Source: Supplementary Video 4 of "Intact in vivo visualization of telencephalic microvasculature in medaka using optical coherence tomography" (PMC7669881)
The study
The authors image the telencephalon of living adult medaka (wild-type Kyoto-cab strain, about one year old) through the intact head with spectral-domain optical coherence tomography (OCT), without surgery or labelling agents. Fish are anaesthetised with eugenol and held in agarose gel.

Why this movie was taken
Structural OCT images of the telencephalon contain thread-like structures darker than their surroundings, and Doppler OCT was used as a functional test of what they are. Single panel: a real-time 2D Doppler OCT section (x–z plane) scanned from the top of the head. Grey is the structural OCT signal; colour overlays the Doppler frequency shift from motion along the beam, blue meaning backward relative to the OCT beam. Isolated coloured pixels can be noise. From top to bottom, such sections pass through skin, skull, pia mater and telencephalon. Printed axes: x 0 to 0.5 mm, z (depth) 0 to about 1.9 mm. 30 frames; frame interval not stated.

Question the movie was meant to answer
Is there a Doppler signal in the telencephalon, where is it, and does it change over time?

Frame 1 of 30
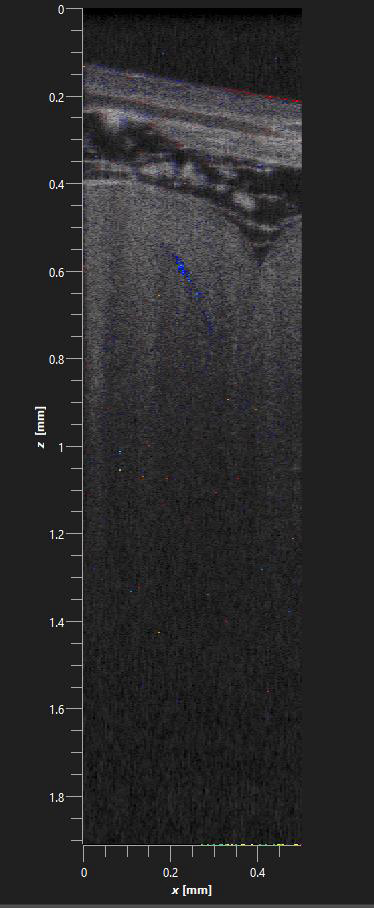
The telencephalon of this living, anaesthetised medaka is being perfused: a narrow channel inside it carries moving scatterers, most likely nucleated red blood cells in a small vessel. The layered skin and skull cover a darker space containing brighter clumps, probably fluid and meningeal tissue, and the pia bounds the brain at about 0.4 mm depth. On one side the surface dips into a V-shaped groove bridged by thin membranes, almost certainly the fissure between the two telencephalic hemispheres, so the vessel lies in one hemisphere close to the midline. In teleosts, the heart drives blood through the gills and then to the brain, where vessels penetrate the neural tissue to deliver oxygen and glucose.

The Doppler signal runs obliquely for about 0.2 mm, sloping toward the midline from roughly 0.56 to 0.75 mm depth, within the parenchyma rather than at the pia. Its continuity sets it apart from the scattered single-pixel noise. The shift has one sign throughout, backward relative to the beam, so flow along this stretch has a consistent axial direction. It is strongest in the shallow part and becomes faint and broken deeper, which could reflect slower flow, a change in vessel angle, departure from the section or loss of light. Flow across the beam would go undetected, so silent tissue need not be unperfused. Later frames will test whether this flow is steady or pulses, perhaps with the heartbeat; one frame cannot tell artery from vein.

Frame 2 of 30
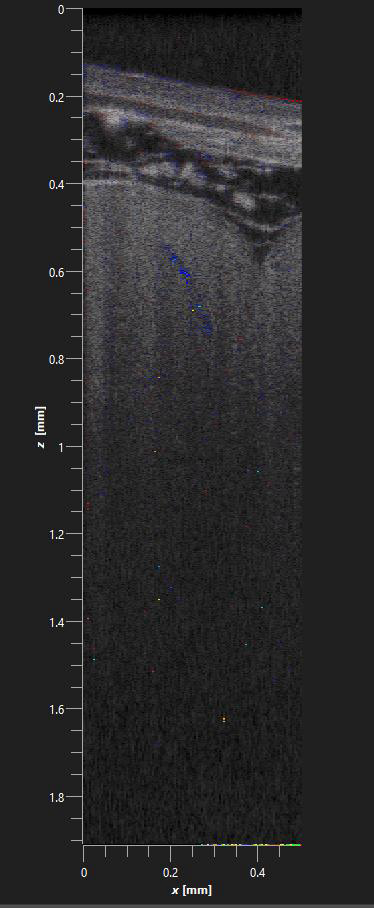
Blood keeps moving through the same intraparenchymal vessel. The Doppler signal reappears along the same oblique path, from about 0.56 to 0.74 mm depth, while the isolated coloured pixels elsewhere have changed places. This persistence is better evidence for a real vessel than the continuity I cited before, since the signal is now broken into patches. Movement of the whole brain would shift the phase of the surrounding tissue too, but the parenchyma on either side stays almost free of backward signal, and the pia and its groove have not moved.

The shift keeps its backward sign, so there is no sign of flow reversal; the lone opposite-sign pixel beside the deeper part is probably noise. Within the path, the strong shallow stretch has split in two, and the deepest part, faint before, is somewhat clearer. In a narrow vessel, red cells passing singly or in clusters with plasma between them could produce such patchiness, but so could speckle near the detection limit. Two frames cannot establish a pulse, nor can the patches be matched as the same cells.

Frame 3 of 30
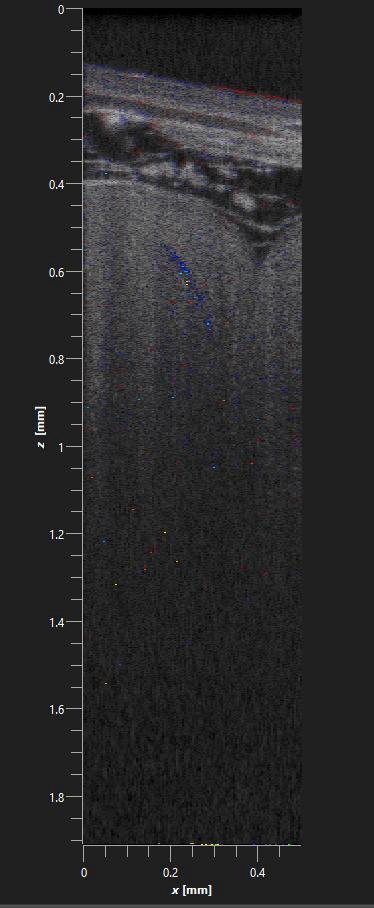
Blood is still flowing through the same vessel, and more of its course is now detectable. The gap in the shallow stretch has closed and a patch of signal has appeared at about 0.66 mm, where there was almost none. The line now runs nearly unbroken from 0.55 to 0.74 mm. Patches that fill in along a fixed path fit red cells passing through one channel better than separate moving spots, although signal flickering around the detection threshold could look the same.

The shift is still mainly backward, but near 0.6 mm it includes paler pixels, with a few of opposite sign just below, at about 0.63 mm. If paler means a larger shift, axial flow there may be fast enough for the phase to wrap, mimicking reversal; noise is the alternative. The lone opposite-sign pixel I called noise in frame 2 also lay next to a pale one, so wrapping is possible there too. The pia and its groove stay still, and the change is too close to frame-to-frame flicker to call a heartbeat.

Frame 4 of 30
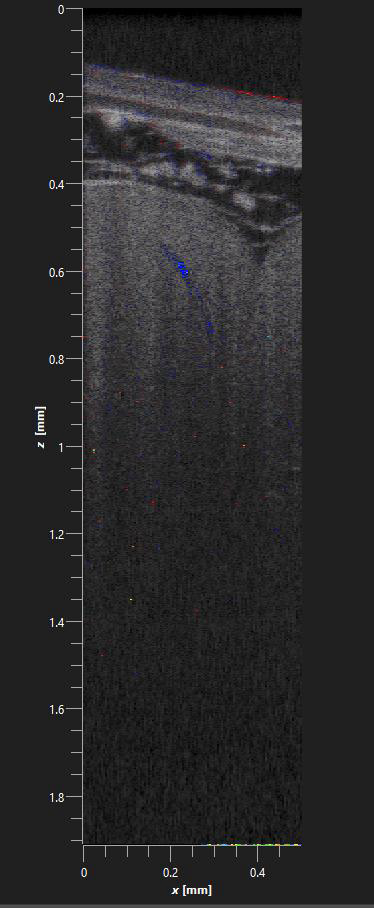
Blood continues along the same vessel, now with a more uniform Doppler shift: the pale and opposite-sign pixels at about 0.58 to 0.63 mm have almost all gone, leaving a compact backward signal at 0.58 to 0.61 mm. If those pixels were phase wrapping, axial flow there has dropped back within the measurable range, as it might between faster moments of a pulse. If they were noise, flow may not have changed at all. Either way, losing them within one frame argues against lasting flow reversal.

The patch near 0.66 mm has thinned to a faint thread that still leads down to a clearer patch at 0.72 to 0.74 mm. This thread supports a single narrow, gently curving channel linking the two patches, with the middle carrying slower axial flow, fewer red cells or less detectable signal. The strong shallow stretch has recurred in each frame, so it probably reflects the vessel's local flow or orientation rather than one passing cell cluster. No rhythm can be claimed yet.

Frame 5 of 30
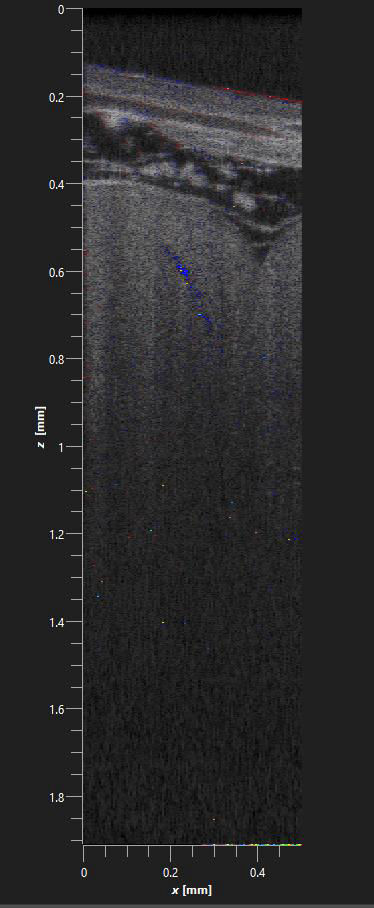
Blood still flows along the same intraparenchymal vessel, and its middle stretch carries detectable flow again. The faint thread of frame 4 has become a nearly continuous backward signal from about 0.55 to 0.74 mm, much as in frame 3. The stretch probably stayed open in between, with its axial flow or red-cell content hovering around the detection limit.

Opposite-sign pixels have returned at about 0.60 and 0.63 mm, and a pale one lies near 0.70 mm. All three sit on the vessel's path, and two are close to where such pixels appeared in frame 3. Their recurrence makes random noise less likely and favours phase wrapping by fast axial flow, although unstable phase among moving cells could also scatter the sign. Since backward pixels surround them, true reversal is improbable. These few pixels came, went and returned over frames 3 to 5, but the backward signal summed along the vessel barely changed and did not dip in frame 4, so a pulse of flow has no support yet. The pia and groove remain still.

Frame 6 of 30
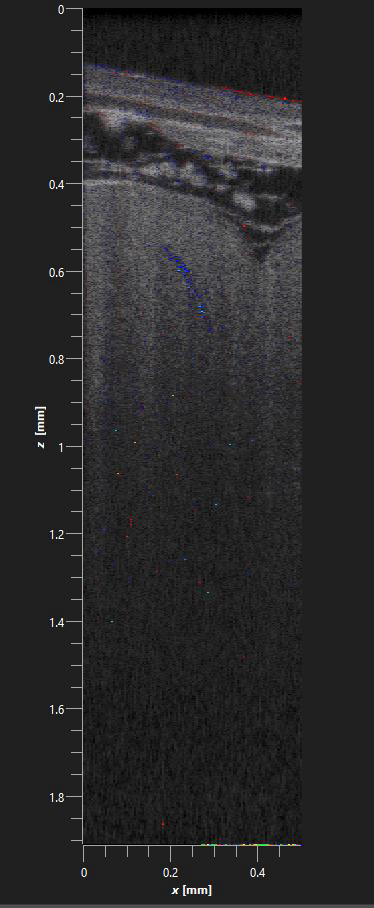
Blood keeps flowing backward relative to the beam through the same vessel, and the fastest detectable axial motion now shows in two places. The opposite-sign pixels at about 0.60 and 0.63 mm have gone. Close to the upper one's position lies a pale pixel of backward sign, which is what phase wrapping predicts if axial speed there hovers around the measurable limit. This strengthens that reading over true reversal, assuming paler means a larger shift.

A cluster of pale pixels now occupies about 0.68 to 0.70 mm, where frame 5 had a single one, so axial flow in this deeper stretch may be faster, perhaps because the vessel runs more steeply here and more of its flow lies along the beam. Below it the signal thins to a weak patch near 0.73 mm.

A small forward-sign spot has appeared beside the groove near the pia. It could be a surface vessel, but after one frame noise is equally likely. Flow persists, without a demonstrable rhythm.

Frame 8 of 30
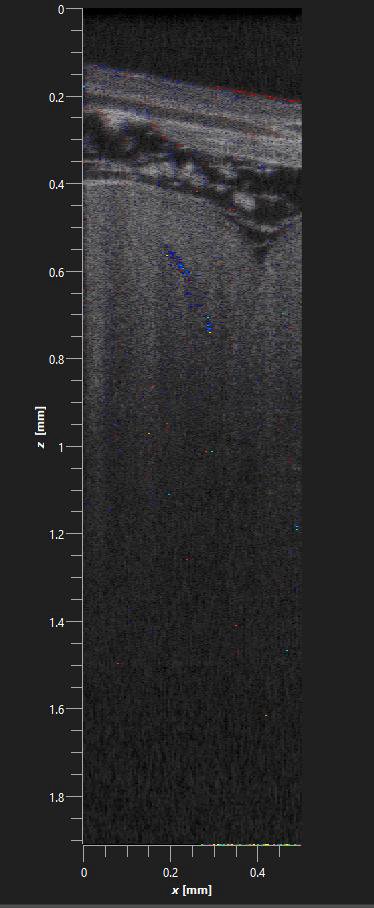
Blood keeps flowing through the same vessel, but the deep stretch with the largest apparent shift has changed place. The pale cluster at 0.68 to 0.70 mm has broken up, and after a single pale spot near 0.74 mm a new cluster occupies about 0.71 to 0.74 mm, while only weak patches remain at 0.65 to 0.68 mm. This weakens my frame 6 suggestion that a locally steeper course made the earlier cluster pale, since vessel geometry should stay put. Changing red-cell content or speed is more likely, with speckle as the alternative; the patches cannot be tracked as one group of cells.

A high-shift, opposite-sign pixel borders the new cluster, as phase wrapping of fast axial flow would predict. A similar one beside the shallow stretch lacks clearly pale neighbours and could be noise. The spot by the groove has vanished, so it was probably noise. The pia stays still, and no heartbeat rhythm is evident.

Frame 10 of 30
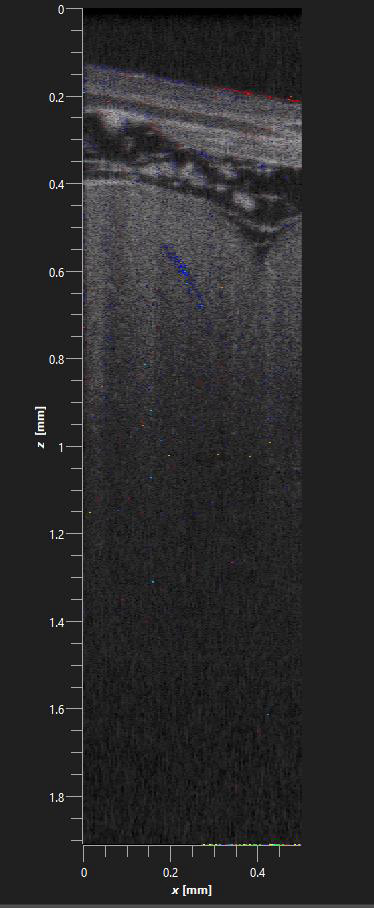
Blood still flows backward relative to the beam through the same vessel, but detectable flow has shifted toward its shallow part. In frame 9 a thin, nearly unbroken line ran from about 0.54 to 0.74 mm, linking the separate patches of frame 8. By frame 10 the stretch from 0.54 to 0.68 mm forms a compact, continuous signal, while the deep cluster at 0.71 to 0.74 mm has dwindled to a trace. The deep segment has faded and recovered before, so slower axial flow, fewer red cells or loss of signal there is likelier than the vessel closing.

In frame 9, pale and opposite-sign pixels lay at about 0.58 to 0.59 mm and at the deep tip. They are gone in frame 10, again suggesting brief phase wrapping, not sustained reversal. A paler patch near 0.68 mm sits where frame 6's cluster was, so a fixed local bend may contribute after all, alongside changing flow. The pia stays still, and no heartbeat rhythm is evident.

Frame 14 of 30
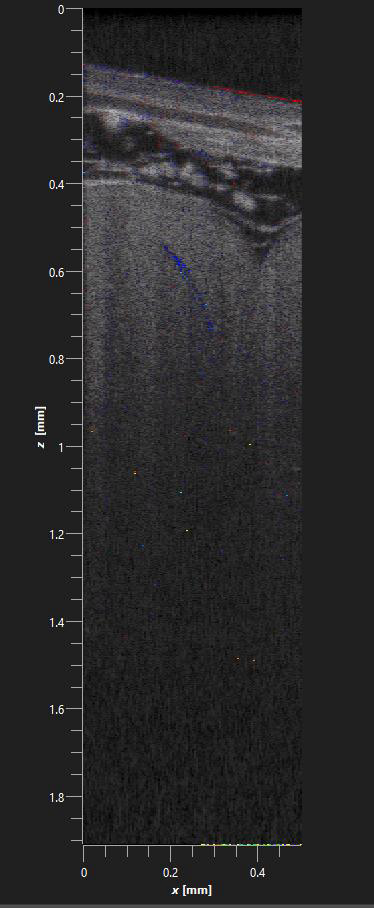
Blood still flows through the same vessel, and its deep segment is again detectably perfused. The patch at 0.71 to 0.74 mm that had dwindled in frame 10 is back in frame 11 and persists, weakly at times, through frame 14. A brief loss of detectable flow therefore explains that fading better than closure.

The shallow stretch stays strong while the middle varies: it is nearly filled to 0.67 mm in frame 12, but reduced to faint patches by frame 14. In frame 13, opposite-sign pixels directly adjoin the palest backward ones at about 0.58 and 0.65 mm, the best support yet for phase wrapping by fast axial flow, though unstable phase remains possible.

Such pixels appear in frames 11 and 13 but not in 10, 12 or 14, echoing frames 3 to 6. A heartbeat sampled about twice per cycle could produce this alternation, but frames 2 and 8 break it, and chance or an acquisition effect remains possible without the frame interval. The pia stays still.

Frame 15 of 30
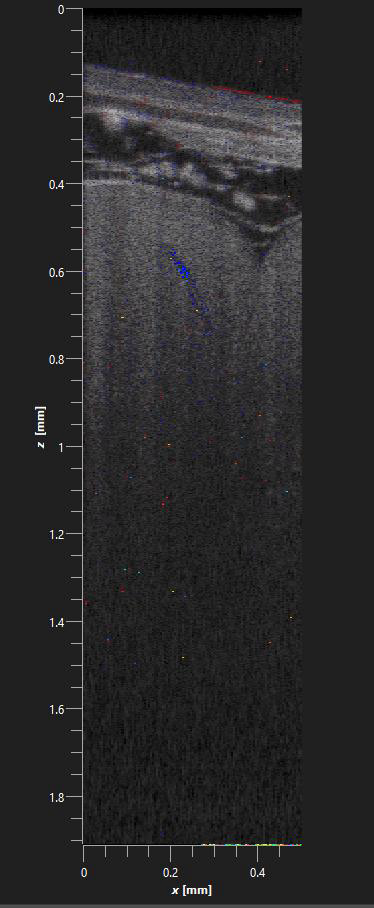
Blood still flows backward relative to the beam through the same vessel, with the detectable flow weighted again toward its shallow part. A compact cluster now fills about 0.58 to 0.62 mm, and a thread has returned below it, down to about 0.68 mm, where frame 14 had only faint patches. Meanwhile the deep patch at 0.71 to 0.74 mm has faded to a trace, as in frame 10. Moving red cells probably remain throughout, with axial speed, cell content or signal varying around the detection limit.

High-shift, opposite-sign pixels lie beside the vessel at about 0.57 and 0.69 mm, so the alternation of frames 11 to 14 continues. However, a similar pixel sits in tissue well away from the vessel, and isolated coloured pixels have also increased elsewhere, even above the skin. This weakens both phase wrapping in this frame and a heartbeat as the cause of the alternation, making frame-wide phase noise a serious alternative. The pia stays still.

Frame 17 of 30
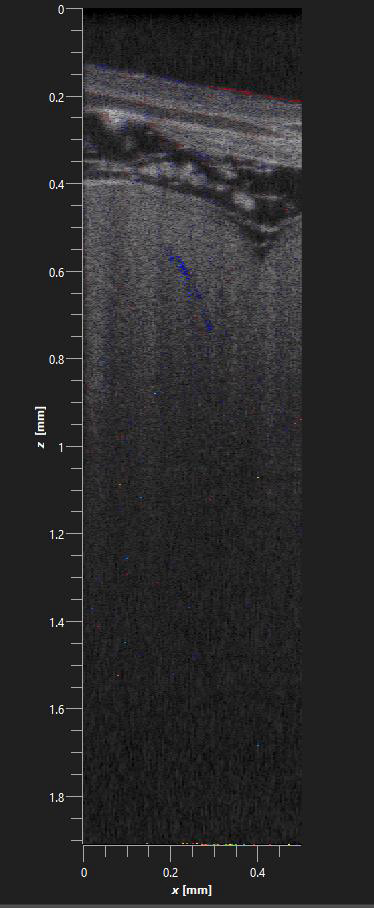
Blood still flows through the same vessel with the same backward sign, and by frame 17 its deep segment is clearly detectable again. In frame 16 the strongest signal was confined to about 0.57 to 0.62 mm, with a few paler pixels near 0.61 mm and only a faint trail below. Those pale pixels are gone in frame 17, and signal extends in patches down to a compact spot at 0.72 to 0.74 mm. This second recovery of the deep segment, after the one in frame 11, again fits a channel that stays open while its red-cell content, axial speed or signal strength fluctuates. Successive clusters of cells passing through could do this, but none can be tracked.

No clear high-shift, opposite-sign pixels lie on the vessel in frames 16 or 17. The alternation would have predicted them in frame 17, so the case for a heartbeat sampled about twice per cycle weakens further. The pia stays still.

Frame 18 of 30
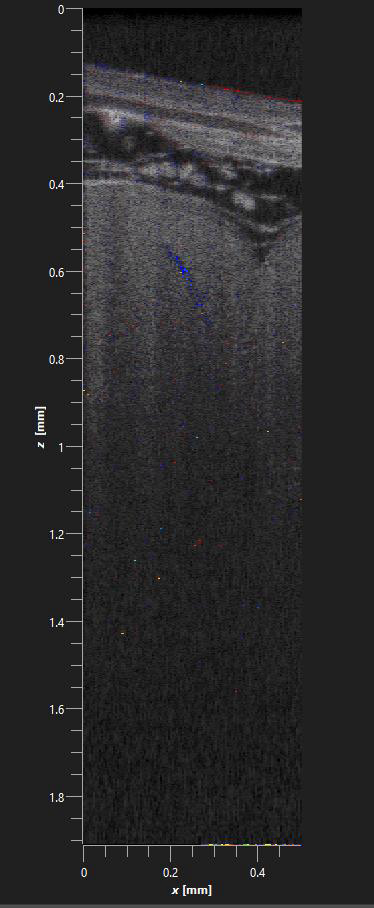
Blood still flows through the same vessel with a mainly backward axial component, and the upper and middle stretches now carry the most detectable motion. The signal forms a nearly continuous line from about 0.54 to 0.68 mm, filling gaps present in frame 17, while the compact deep spot at 0.72 to 0.74 mm has faded to a weak patch near 0.72 mm. This redistribution again fits red-cell supply or axial speed varying along an open channel, but signal flicker near the detection limit remains an equally plausible cause.

Opposite-sign, high-shift pixels have returned on the path at about 0.60 mm, beside paler backward pixels, and near 0.70 mm, both sites where such pixels have appeared before. Fast flow wrapping the phase could explain them, but similar pixels are scattered through deeper tissue away from the vessel, as in frame 15, so phase noise is a serious alternative. The pia and groove stay still, and no heartbeat rhythm is established.

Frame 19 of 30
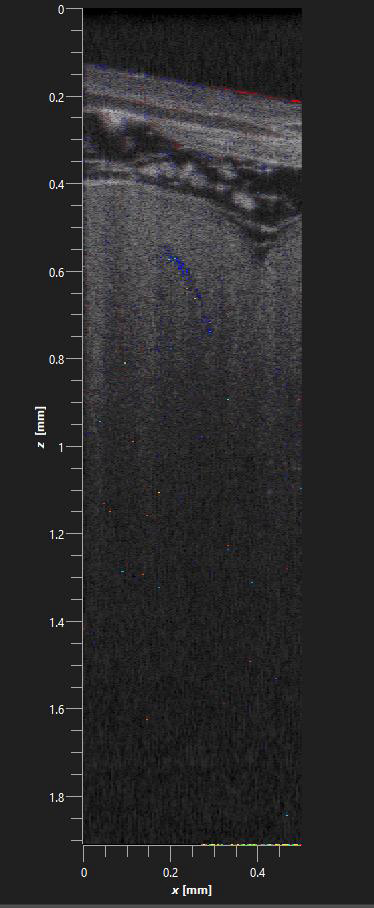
Blood still flows backward relative to the beam through the same vessel, and its deep segment again carries detectable flow. The spot at about 0.74 mm is back, with a fainter patch just above it, while the middle stretch that was nearly continuous in frame 18 has shrunk to a patch near 0.66 mm with gaps around it. This is the third return of the deep signal, after frames 11 and 17, so the channel very probably stays open while red-cell supply, axial speed or signal strength varies. The middle fading as the deep part returns could suggest cells moving deeper, but frames 17 to 18 showed the opposite shift, so flow direction cannot be read from the patches.

The palest backward pixels now lie near 0.57 mm. High-shift pixels, probably of opposite sign, sit on the path at about 0.64 and 0.66 mm without clearly pale neighbours, and similar ones dot deeper tissue, so noise is as likely as phase wrapping. Their presence in two successive frames further weakens the every-other-frame pattern and any heartbeat inferred from it.

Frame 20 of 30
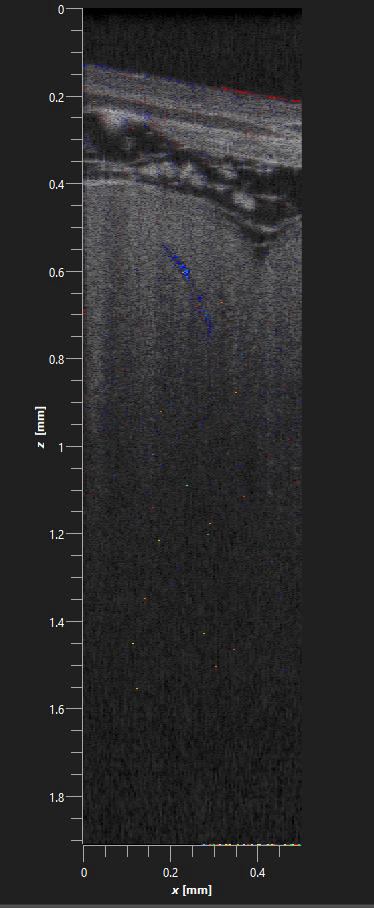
Blood still flows backward relative to the beam through the same vessel, and its deep segment now carries detectable flow over a longer stretch. The isolated spot of frame 19 has become a thin, continuous thread from about 0.69 to 0.74 mm, linked to the shallow signal by a patch near 0.66 mm. The thread also shows the vessel bending to run more nearly along the beam at depth. In-plane, that should increase the axial shift for a given speed, so the change of angle I offered in frame 1 is a poor explanation for weak deep signal. Slower flow, fewer red cells or loss of light fit better.

The palest backward pixels now cluster near 0.60 mm rather than 0.57 mm. Red cells carried deeper could produce that shift, but so could speckle, and one step cannot give flow direction. Opposite-sign pixels off the vessel and scattered through the deepest region are probably noise.

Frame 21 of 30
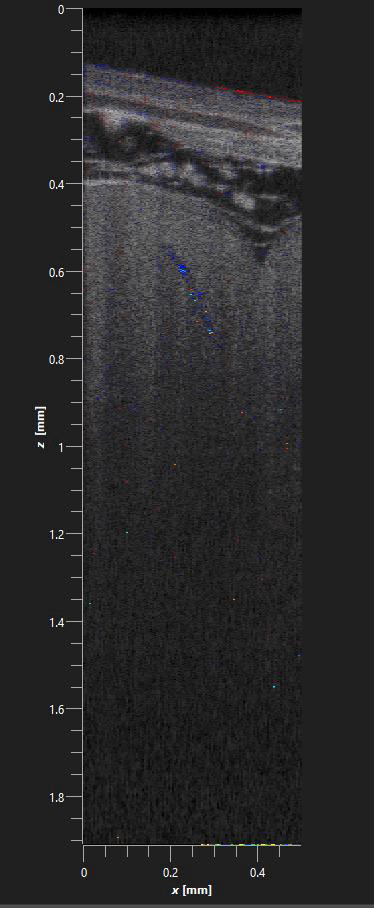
Blood still moves through the same vessel with a mainly backward axial component, and large apparent Doppler shifts now occur at several depths at once. Pale pixels lie at about 0.60, 0.65 to 0.66 and 0.74 mm, whereas in frame 20 the clearest group was near 0.60 mm. A general rise in flow should speed red cells along the whole channel and could produce this, but the backward signal summed along the vessel is no stronger than its average so far and is somewhat weaker than in frame 20. Faster cells at separate points, or chance fluctuation of a few pixels, would explain the pattern as well.

Some high-shift or opposite-sign pixels directly adjoin the pale ones at about 0.64 and 0.74 mm, supporting phase wrapping there over true reversal. The deep thread of frame 20 has broken into patches. The upper pale group has not moved deeper, so frame 20's hint of flow direction gains no support. The pia stays still, and no heartbeat rhythm is established.

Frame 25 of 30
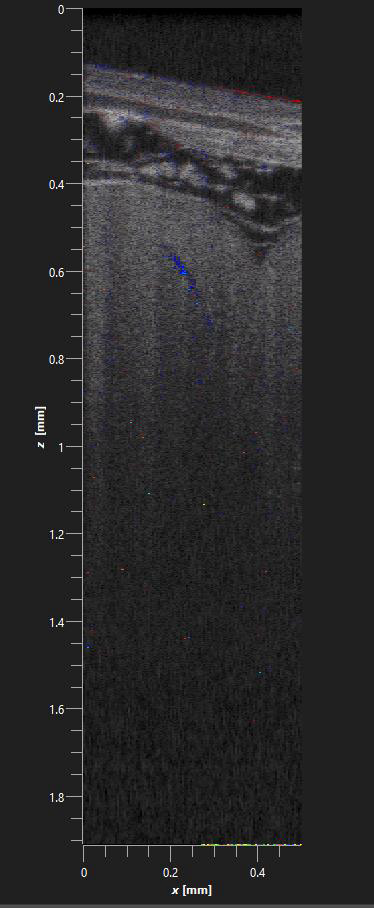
Blood still flows backward relative to the beam through the same vessel, and the large shifts of frame 21 neither ended cleanly nor grew into a lasting change. By frame 22 the deep pale spot had gone, although patchy signal still reached about 0.74 mm and some pixels stayed pale near 0.59 mm. Frame 23 brought a stronger backward signal, with a pale cluster near 0.60 mm and a paler patch near 0.66 mm. In frame 24 the site near 0.59 to 0.60 mm was still pale, and small pale spots lay near 0.66 and 0.74 mm, with a high-shift, opposite-sign pixel near 0.65 mm. Because large shifts near 0.60 mm recur from frame to frame, the vessel's local course or width probably helps set where axial flow is fastest, and no single surge is needed.

By frame 25 the signal is compact from about 0.56 to 0.61 mm and thinner to 0.67 mm, and the deep patch near 0.72 mm is faint. Slower axial flow, fewer red cells or weaker signal there remain the likeliest causes, since that segment was detectable in frames 22 to 24. A weak forward-sign spot in the groove, near 0.56 mm depth, may be noise. The pia stays still, and no heartbeat rhythm is evident.

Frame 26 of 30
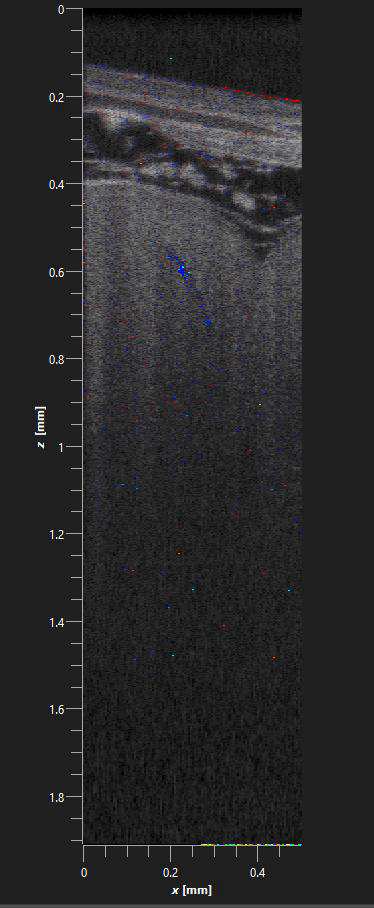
Blood keeps flowing through the same vessel, and its deep segment is again clearly detectable: the faint patch of frame 25 has become a compact backward signal near 0.72 mm, with a thin trail above it from about 0.67 mm. At about 0.59 to 0.60 mm a few very pale pixels now stand out, so the largest axial shift recurs at a site where it has often appeared. This recurrence suggests that local vessel course or width helps set it, with flow varying on top. Meanwhile the stretch from 0.62 to 0.66 mm has nearly gone silent, probably through fewer detectable red cells or weaker signal, since flow persists on both sides.

As in frames 18 to 19, the middle fades as the deep part returns, but I should correct my suggestion that cells might be moving deeper. If "backward" means against the beam's travel, blood is rising toward the brain surface, which would fit a draining vein without excluding an artery. No rhythm is evident.

